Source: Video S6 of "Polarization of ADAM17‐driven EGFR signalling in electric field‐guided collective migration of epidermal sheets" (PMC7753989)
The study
The authors apply direct-current electric fields to monolayers of HaCaT cells, a human keratinocyte line, in an electrotaxis chamber. They film how the cells move and test the part played by ADAM17, an enzyme known to cut EGF receptor ligands such as HB-EGF from the cell surface.

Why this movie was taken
It compares three treatments, side by side, all at 100 mV/mm. Left: NC, negative control siRNA. Middle: siADAM17, siRNA against ADAM17. Right: siADAM17 plus recombinant human HB-EGF (100 ng/ml in the methods). Transmitted-light greyscale images with no fluorescent marker. In each panel + (anode) is at left and - (cathode) at right; the white arrow gives the field direction. The red marks and lines and blue arrowheads are added overlays, apparently tracks of selected cells; the paper does not explain them. The methods give one image every 5 min for 6 h; no clock is printed. Scale bars are unlabelled here (50 µm in the matching figure).

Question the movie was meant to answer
How do the cells move in the field under each of the three treatments, and do direction and speed differ between them?

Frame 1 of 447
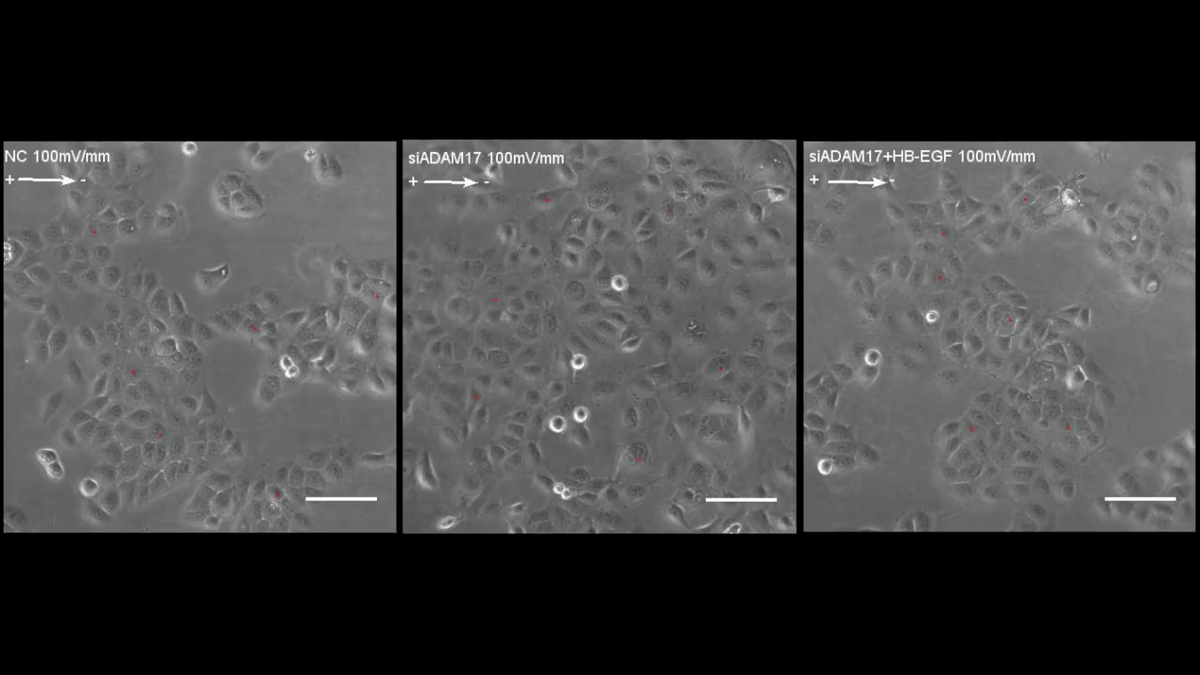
HaCaT keratinocytes are attached as cohesive epithelial sheets, and the experiment asks whether they need ADAM17 to turn an electric field into directed movement. In skin, a wound short-circuits the voltage across the epidermis, producing fields of about this strength with the cathode at the wound. In other work, keratinocytes generally migrate toward the cathode [PMC4437307], but the HaCaT line is reported to go to the anode at 100 mV/mm, with EGF receptor signalling needed for good steering [PMC11763975]. So the polarity has to be read from the control. ADAM17 sheds HB-EGF, which can activate EGFR on the same cell or its neighbours. If that step matters, knockdown should weaken whatever directional response the control shows, and soluble HB-EGF should restore it by bypassing the missing protease.

At this starting point the cells show no shared orientation. In the control close-up, polygonal cells sit in close contact inside the island, while looser cells at its edges are spindle-shaped and point in various directions. Scattered bright, rounded cells in all three panels are probably dividing or poorly attached. The marked cells have no tracks yet, so direction and speed cannot be judged. The sheets also differ in packing: control and HB-EGF-treated cells form islands with open space, while ADAM17-depleted cells are nearly continuous. Crowding could itself restrain movement, so it must be weighed against any effect of knockdown.

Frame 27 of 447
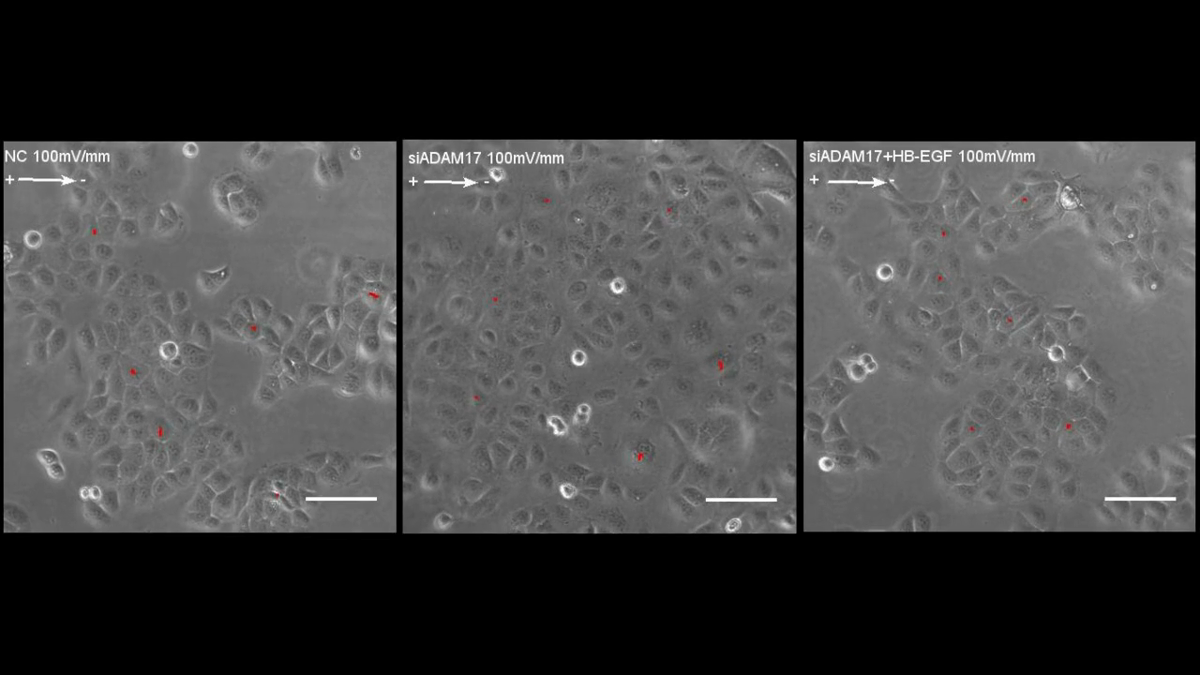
None of the three sheets has begun a coordinated move along the field. Tracks are only a fraction of a cell length, and the longest run partly across the field, including in controls, so this looks like local jostling. About 35 minutes have passed if the images are 5 min apart. Keratinocytes need time in a field to polarise their protrusions, so the quiet start says nothing yet about ADAM17.

Cell division is the clearest activity. Rounded cells split into pairs in all three sheets, and a bright control pair flattens back among its neighbours, as daughters do when they rebuild adhesions after cytokinesis. This supports the mitotic reading of many rounded cells and shows that knockdown cells still divide. One elongated ADAM17-depleted cell also shortens and rounds its body, probably by releasing its adhesions, but this single retraction shows no field preference.

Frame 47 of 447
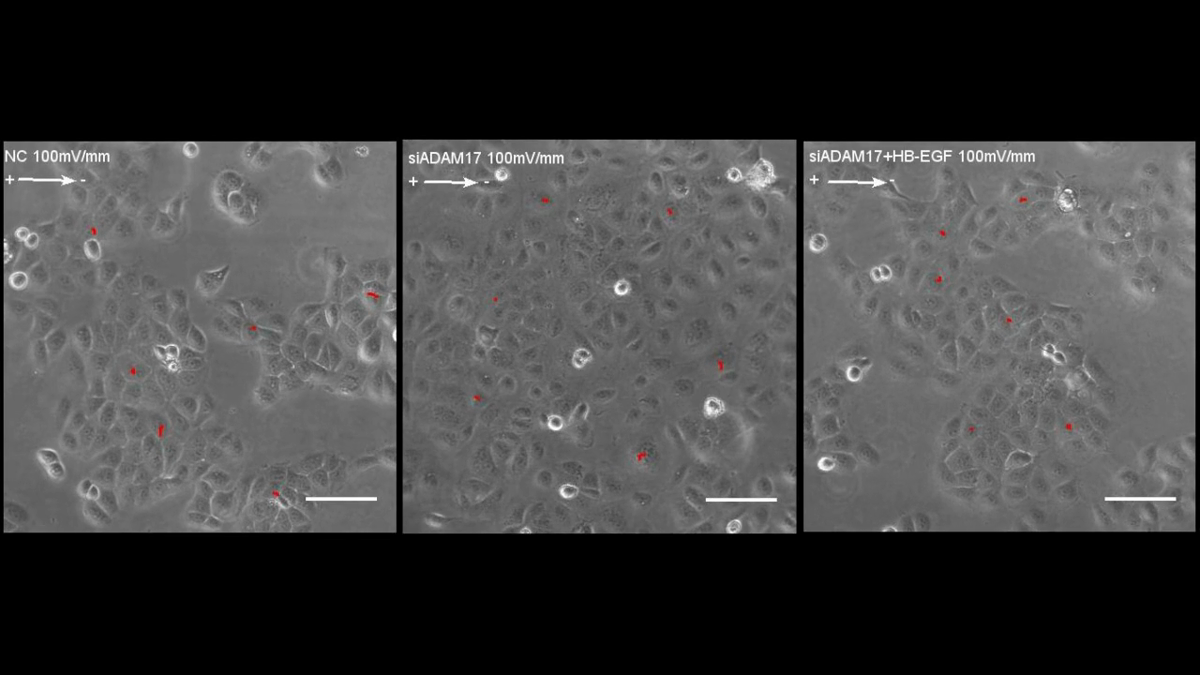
All three sheets are still dividing and reshaping locally, with no collective move along the field about 60 minutes in. Tracks have lengthened only slightly, so no treatment difference can be claimed yet.

In the HB-EGF-treated sheet, a rounded cell elongates, then pinches into two, the order expected of anaphase and cytokinesis. A nearby edge cell pulls in and rounds, probably entering mitosis. A rounded control cell cleaves into two within one 5-minute step, and at the same moment a small flat neighbour beneath it contracts into a third bright body. This makes a three-lobed cluster, but it probably is one ordinary division beside a retracting cell. Other control cells round up or split.

Among ADAM17-depleted cells, two broadly spread cells contract into bright, irregular masses, and the lower one becomes nearly round by the end. Strong actomyosin contraction and loss of adhesion would explain this; the rough surface suggests blebbing, but mitotic rounding, detachment and early death remain possible. Two cells cannot establish a knockdown effect. The neighbouring cells largely hold their positions, so these contractions are local rather than a sheet-wide response.

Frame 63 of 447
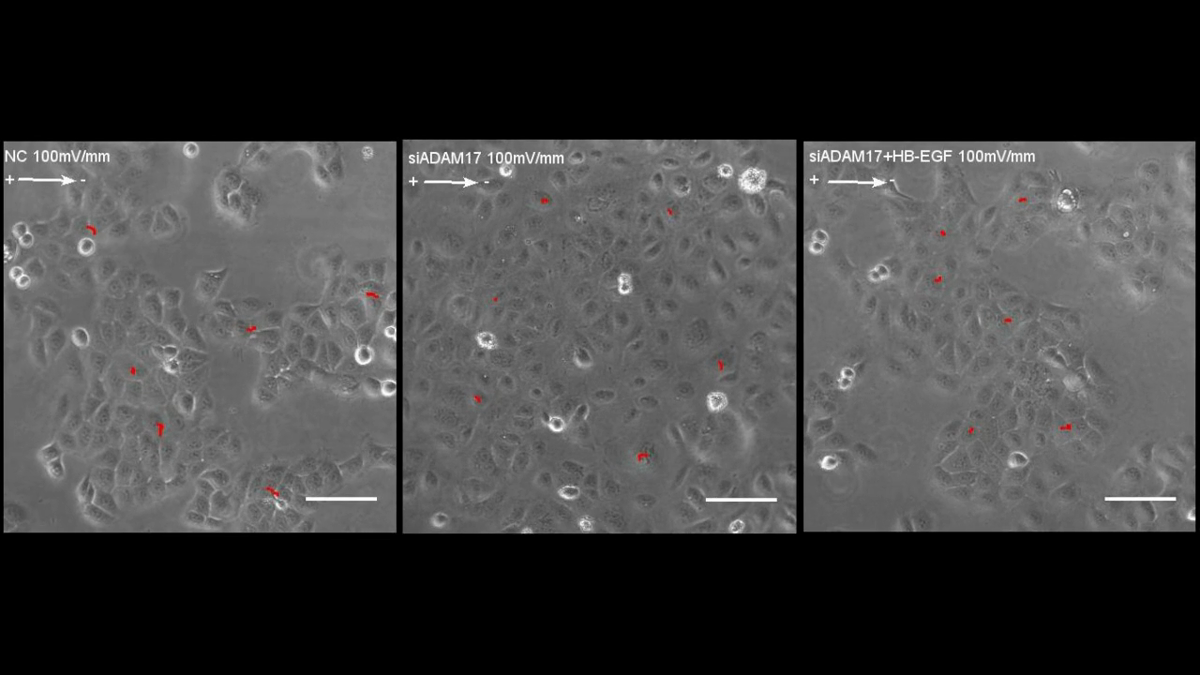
The first anodal steps appear, about 80 minutes in. Four of the six marked control cells extend their tracks toward the anode by a few micrometres and none toward the cathode; three HB-EGF-treated cells make smaller anodal steps, while ADAM17-depleted tracks hardly change. The moves are still well under a cell length, so ADAM17's role remains open.

A third ADAM17-depleted cell collapses from an angular, spread shape into a bright, rough-edged mass over about 10 minutes, then compacts further. Rapid actomyosin contraction with blebbing is likely. The rough surface fits early death or detachment better than ordinary mitotic rounding, but does not settle it. Its neighbours stay in place.

By contrast, a teardrop-shaped control cell at an island edge draws in its tail and becomes smoothly round, probably entering mitosis. Rounded control and HB-EGF-treated cells split into pairs, and one knockdown cell that has been round since the start pinches into two rough lobes. In the control cluster the two upper bodies dim and flatten like daughters, while the lower one stays bright and rough, more like a cell losing its hold.

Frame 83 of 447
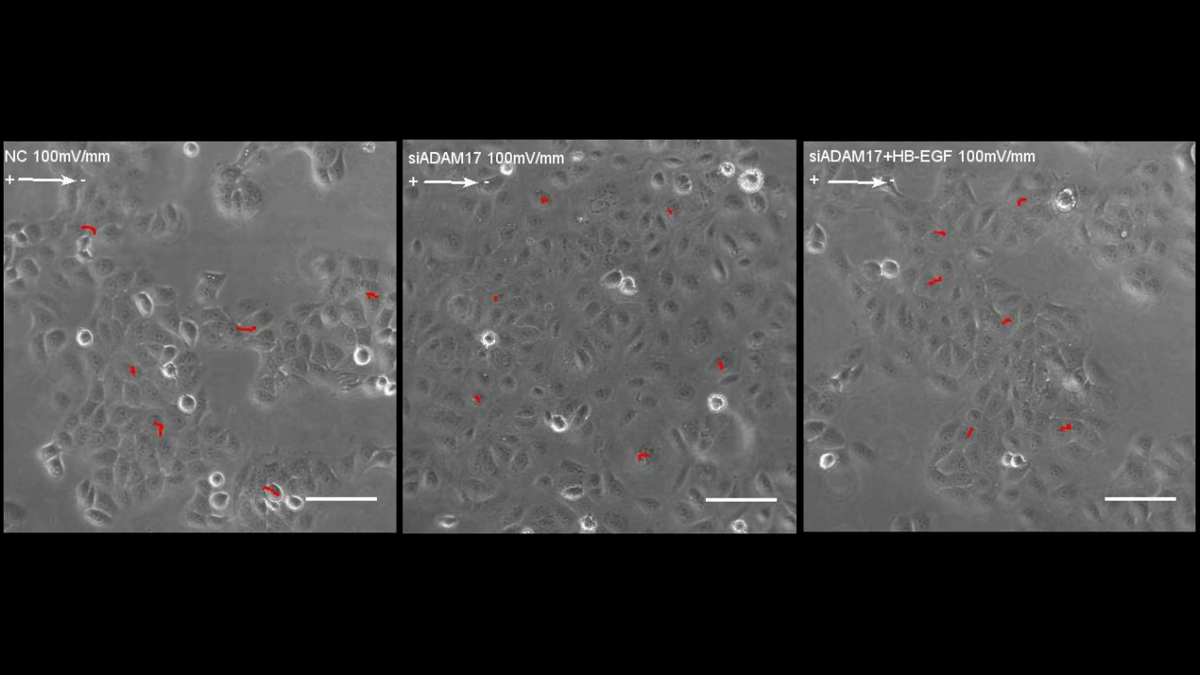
The anodal bias becomes clearer in two of the three sheets, about 105 minutes in. A marked control cell in the central island advances steadily anodally, another near the upper-left edge follows, and two others make shorter steps. In the HB-EGF-treated sheet, two marked cells move clearly the same way and two more drift slightly; the average gain, about 2 µm if the bar is 50 µm, matches the controls here. ADAM17-depleted cells hardly extend their tracks. This fits a need for shed ligand that soluble HB-EGF replaces, and the anodal polarity fits reports on HaCaT cells, but the moves are short and few, and the denser knockdown sheet may simply hold its cells in place.

Division continues. Several control cells round up and an HB-EGF-treated cell splits in two. In the knockdown sheet the two-lobed cell begins to lose its bright outline, while a spread cell touching it pulls in and rounds; these are two separate cells, not one pair drifting apart. At least two of the rough knockdown masses smooth into compact spheres, making mitotic rounding likelier; neither has yet divided.

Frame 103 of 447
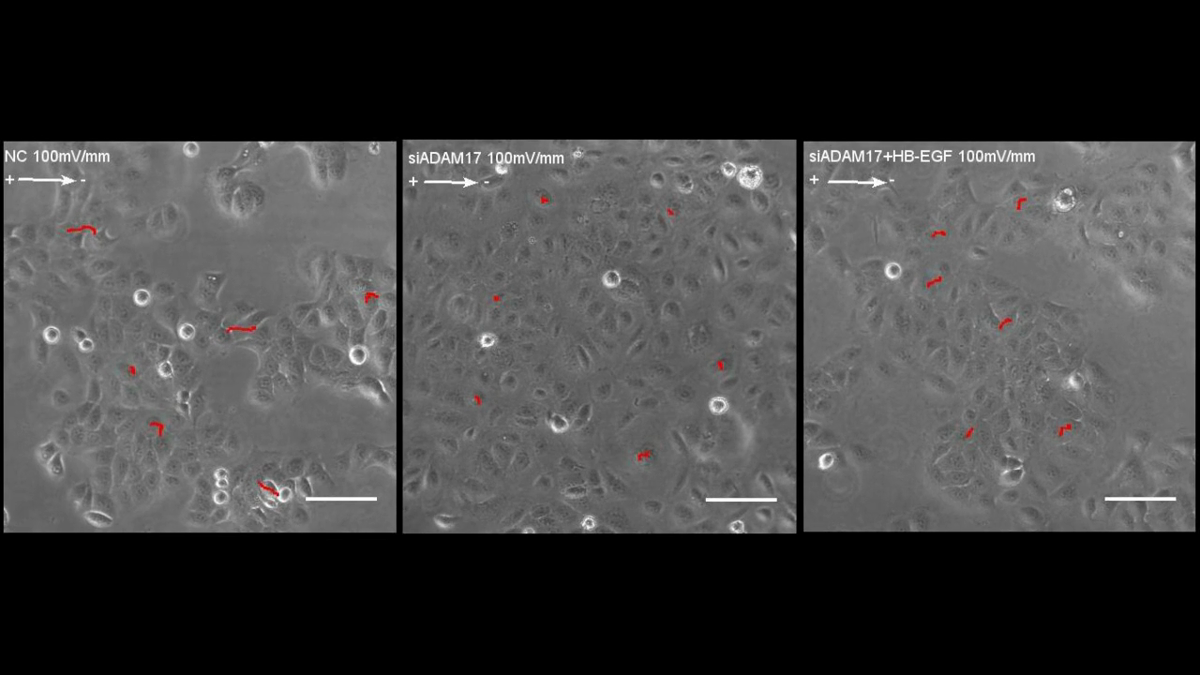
The control cells are extending the anodal bias, while both ADAM17-depleted sheets lag. About 130 minutes in, the marked control cell at the upper edge makes a clear anodal run of about 8 µm (50 µm bar), the central-island cell continues the same way at the same pace and the lower cells inch along, but other marked controls barely advance. Knockdown cells still hold almost still. HB-EGF-treated cells gain about half as much as controls, mainly through one cell moving obliquely, so any restored movement is partial. Slow EGFR-driven polarisation could explain the overall lag, but crowding still could account for the still knockdown sheet.

Control cells also divide briskly: one elongates and splits about halfway through, its daughters then lose their bright round outline, and another splits near the end. HB-EGF-treated daughters flatten and spread as they re-adhere. In the knockdown sheet, the formerly two-lobed cell flattens back into the sheet, while the neighbour touching it completes its rounding into a smooth sphere, probably for mitosis. Two earlier rounded knockdown cells remain undivided.

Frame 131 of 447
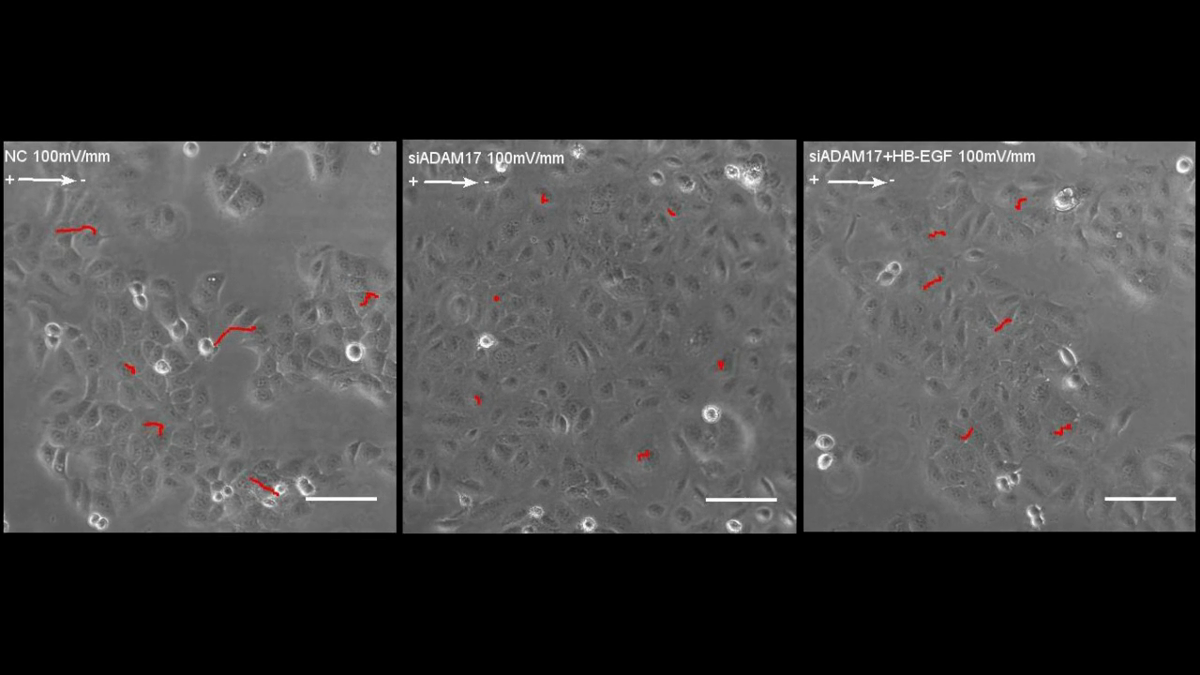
The control sheet is widening its lead. About 165 minutes in, all six marked control cells step toward the anode, averaging about 6 µm in 35 minutes if the bar is 50 µm, roughly double the HB-EGF-treated cells. The upper-edge and central-island cells go farthest and the lower cells follow in smaller moves. A lone cell in the open gap stays in place, which argues against whole-field drift. The central-island cell turns obliquely along the island edge, then rounds abruptly into a bright sphere at its track's leading end. If it is entering mitosis, it should lose its traction and pause.

ADAM17-depleted cells still barely advance. HB-EGF-treated cells add short anodal segments, a partial rescue at best; crowding remains a possible brake on the knockdown sheet.

Division is brisk in all three sheets. One knockdown sphere cleaves and its daughters flatten within about 25 minutes, confirming mitosis for that cell. Knockdown cells can therefore round, divide and re-spread, so their slow migration is unlikely to reflect general failure of contraction or adhesion. Two others remain round and undivided.

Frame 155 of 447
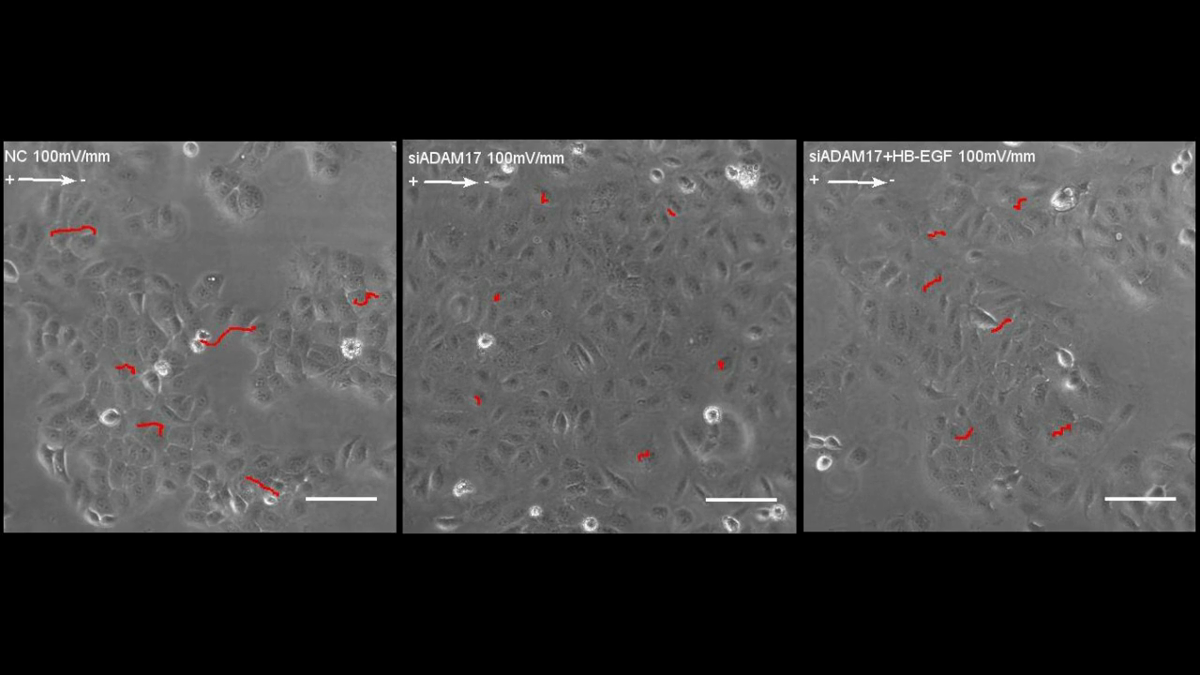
Control cells keep up their fastest advance toward the anode, about 11 µm/h if the bar is 50 µm, even though division halts the leading cell of the central island. About 195 minutes in, that cell's track has caught up with the bright sphere, confirming that the tracked cell rounded. The sphere itself barely moves for about 35 minutes, then cleaves into two at the end. Dismantling adhesions for mitosis would remove the traction needed for migration, so its pause need not mean the field cue has weakened. A nearby control cell rounds, and other control daughters flatten. In the right-hand island, a control cell that has stayed round for about two hours shrinks and turns rough without dividing, probably starting to die.

ADAM17-depleted cells add almost no displacement. Two of their spheres have now been round for more than two hours, suggesting mitotic delay or failing cells. HB-EGF-treated cells make only small anodal moves, so rescue remains partial. One of their rounded cells splits and its daughters begin spreading, while an adjacent sphere has been round since the start. Long-rounded cells therefore occur in all three sheets, so knockdown is not needed to explain them.

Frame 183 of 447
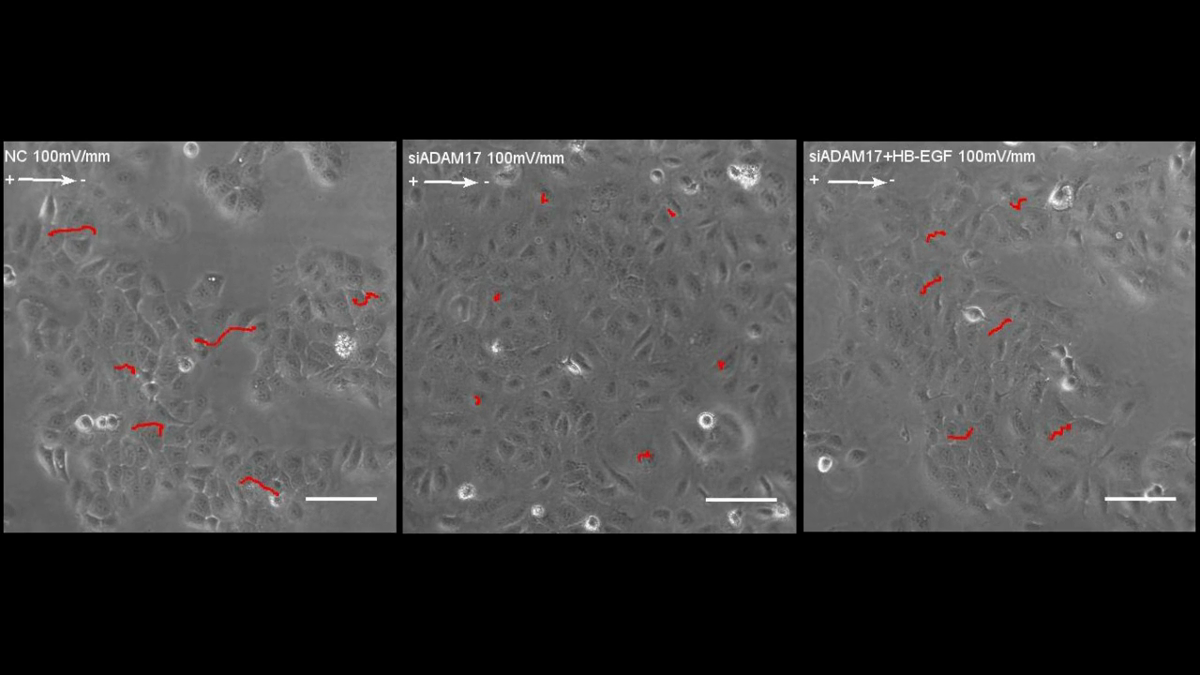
The control sheet is still moving toward the anode but has slowed to less than half its earlier pace, while mitosis keeps taking cells out of migration. About 230 minutes in, the central-island daughters lose their bright round outline, presumably re-adhering. Below them, a rounded control cell cleaves. At the lower-left island, a spindle-shaped cell rounds beside an existing sphere, which then splits. In the right-hand island, the rough control cell breaks into grape-like blebs, probably dying.

ADAM17-depleted cells again add almost no net displacement. One knockdown cell that had been round for about two and a half hours collapses in a single 5-minute step into a small, dim, rough body, then begins to creep toward the cathode. It leaves no flattened cell or daughters of its own that can be seen, so death and loss of adhesion look likelier than mitotic slippage. The other long-rounded cell stays round.

HB-EGF-treated cells gain small anodal segments, most clearly the lowest marked cell near the island's lower edge. Because the controls have slowed, the two sheets now advance at nearly the same rate. One HB-EGF-treated cell divides and another rounds, so both sheets keep cycling.

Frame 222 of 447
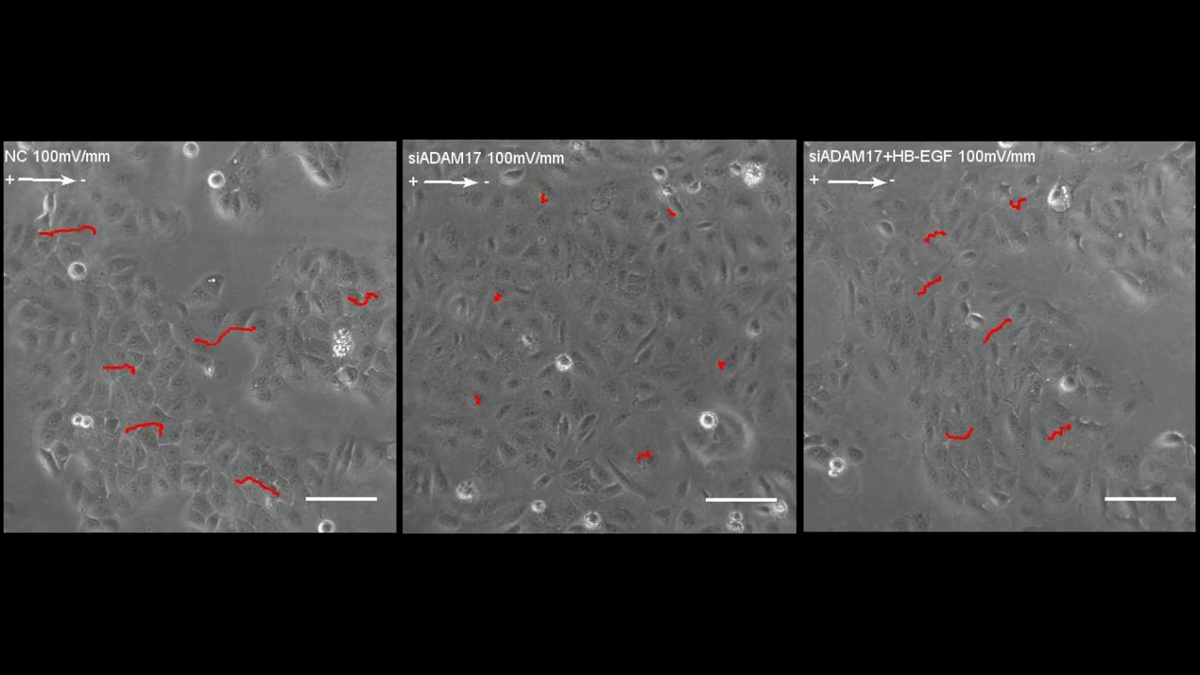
Control keratinocytes remain the most responsive to the field, but their anodal advance is slow and uneven at about 275 minutes. The upper-edge cell and two marked cells inside the left sheet gain the most ground, others inch along, and the central-island lineage adds nothing even after re-spreading, so recovery from mitosis does not guarantee renewed steering.

ADAM17-depleted cells still barely advance, although one near the sheet's centre rounds up and a rough pair separates at the lower edge. The small rough remnant of the collapsed knockdown cell keeps creeping cathodally over the sheet, as loose material rather than a crawling cell. HB-EGF-treated cells all add small anodal gains, one as a clear oblique step, averaging nearly half the control distance, so rescue is partial but consistent.

Control division stays brisk: a spread cell below the upper track becomes a sphere within minutes, and the lower-left sphere cleaves. An HB-EGF-treated cell also divides, and its products lose their round shape, while the long-rounded sphere at that sheet's edge turns lobed and irregular. The control cell with grape-like blebs remains fragmented, supporting death. One long-rounded knockdown cell is still undivided, consistent with mitotic arrest or failing adhesion.

